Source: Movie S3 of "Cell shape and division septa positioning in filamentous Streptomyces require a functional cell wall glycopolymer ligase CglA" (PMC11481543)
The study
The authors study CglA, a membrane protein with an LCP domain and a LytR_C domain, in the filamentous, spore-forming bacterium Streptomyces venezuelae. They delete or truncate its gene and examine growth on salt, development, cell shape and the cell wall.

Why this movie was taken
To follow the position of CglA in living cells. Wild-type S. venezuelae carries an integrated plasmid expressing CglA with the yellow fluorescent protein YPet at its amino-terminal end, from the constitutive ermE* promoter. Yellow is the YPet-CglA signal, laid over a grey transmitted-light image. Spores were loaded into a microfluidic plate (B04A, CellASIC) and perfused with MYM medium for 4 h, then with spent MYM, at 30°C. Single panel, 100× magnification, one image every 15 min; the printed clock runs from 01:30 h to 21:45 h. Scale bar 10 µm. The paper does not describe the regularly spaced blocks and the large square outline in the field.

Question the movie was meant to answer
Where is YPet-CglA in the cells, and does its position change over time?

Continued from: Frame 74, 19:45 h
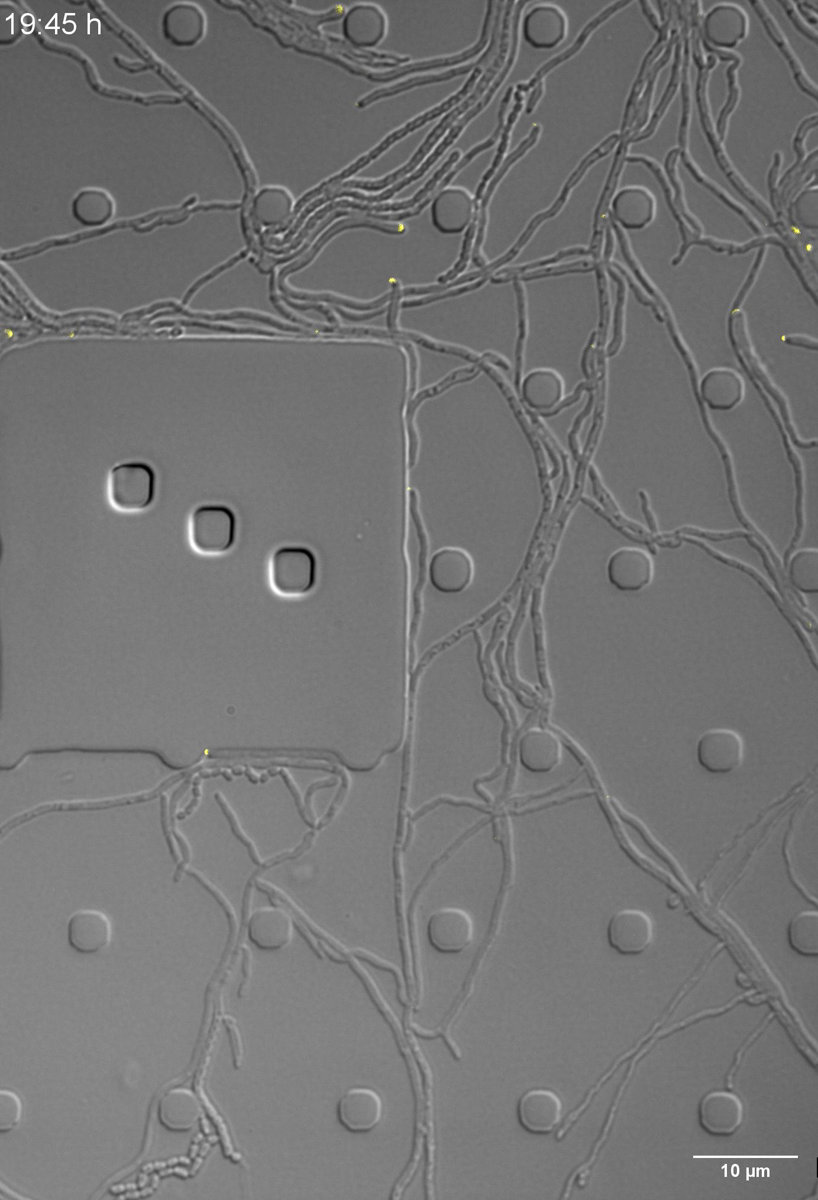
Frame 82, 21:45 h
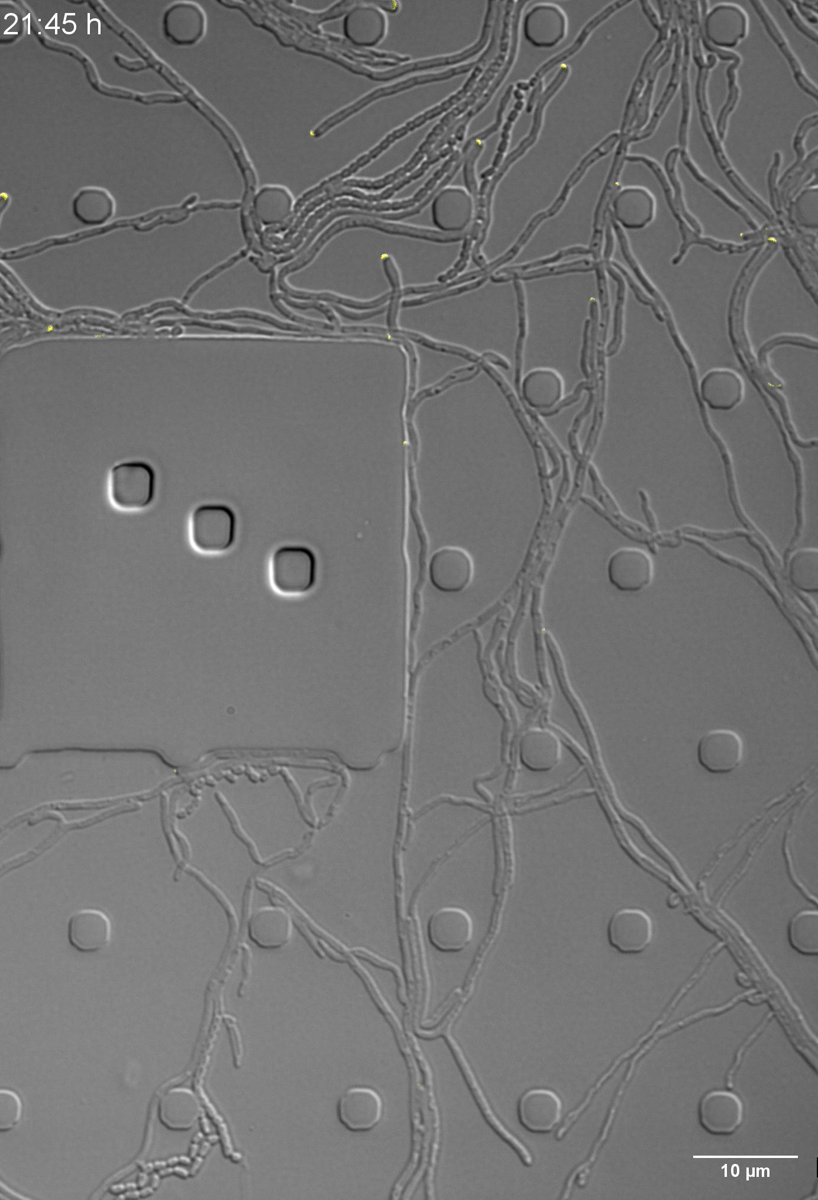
The spore chains of the upper bundle mature while scattered tips keep growing. Beads already present at 19:45 h become more deeply constricted, and from about 20:30-20:45 h parts of the chains kink and rounded bodies stand out singly. They show no clear YPet-CglA, while adjacent tips do: the hypha below the upper pillar turns past the pillar and speeds up from about 6 to 9-10 µm per hour, its focus still at the tip.

Recruitment remains adjustable. A smooth tip beside the upper bundle grows at 2-3 µm per hour with a faint focus that brightens several-fold between 21:15 and 21:30 h. A hypha entering below the square has a focus that becomes two spots at 21:00 h as it meets a neighbour and forks; one daughter carries a focus until 21:30 h, and none is visible at 21:45 h. Another on the right bends along a neighbour it meets, and its focus spreads into a broad arc.

Exceptions persist: a lower-central branch adds about 12 µm at 8-11 µm per hour with no visible signal, then stops around 21:00 h.

In this interval YPet-CglA appears mainly at polar growth sites, changing with individual tips. This fits a role in new wall, but localisation alone cannot show function.

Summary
*Streptomyces venezuelae* builds a mycelium by inserting wall at hyphal tips and branching from side walls; parts of it later divide into spores. The founding spore, still compact at 01:30 h, germinated at about 02:15-02:30 h and became a germling roughly 19 µm long by 06:30 h; a second, paused germ tube resumed soon after. YPet-CglA first appeared at 06:00-06:30 h, as foci at tips of hyphae arriving from outside the field. By 08:45 h the longest hypha was extending at about 30 µm per hour, and branching filled the space by 11:30 h, when foci were near their most numerous. At about 09:30 h the far part of the first germ tube collapsed, probably a lysis contained by a cross-wall. By 14:15 h most interior tips had slowed to 1-4 µm per hour and many had lost their foci, probably as nutrients or polarity complexes declined. Regular septation began at about 14:15 h near the lower edge, reached the upper bundle by 17:00 h and gave chains of roughly 1 µm compartments. Nearby vegetative tips kept growing, several with renewed YPet-CglA.

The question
The movie answers this largely. YPet-CglA lies mainly in small foci at hyphal tips and emerging branches (06:30 and 11:30 h). From about 09:15 h it also forms fixed bands across older hyphae, probably at vegetative cross-walls, and a diffuse lateral signal in some crowded or stalled hyphae until about noon. Its position does change: foci ride advancing tips, appear at new branches, sometimes divide at forks, and fade from many tips by 17:00 h, yet still mark scattered growing tips at 21:45 h. Spore chains show no discernible signal (17:00 and 21:45 h). Tip enrichment is clear. The identity of the bands, low levels at sporulation septa and the native timing remain unresolved, because there is no septum marker, the fusion is constitutively expressed, detection is limited and native CglA is unlabelled. Function is not tested.

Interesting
1. Some tips extend without a visible focus; one lower-central branch ran at 8-11 µm per hour until about 21:00 h, and its parent hypha kept about 10 µm per hour while its focus dimmed sevenfold. A large cluster may be dispensable for elongation. I am moderately sure, since focal depth or unlabelled CglA could mislead. Test: z-stacks of the fusion as sole copy, with fluorescent D-amino acids, and tip speeds in a *cglA* deletion.

2. A band across a trunk (09:45-10:15 h) became an edge focus and then a branch (12:00 h), and a broad tip signal became two foci before forking. In *S. coelicolor*, DivIVA foci precede branches and mostly split off from tip foci [PMC3297577]; a branch starting at a cross-wall band could be another route. I am fairly sure of the sequences, but they are few and the mechanism is a guess. Test: image CglA with DivIVA and FtsZ every 1-2 minutes, then deplete DivIVA.

3. Spore chains formed beside tips still growing, some regaining foci late. Fate may be set compartment by compartment, with cross-walls as boundaries: hyphae without them lyse often and septate throughout the mycelium [PMC8748795]. I am sure of the coexistence, less of the cause. Test: image FtsZ with natively expressed CglA in strains with and without cross-walls.

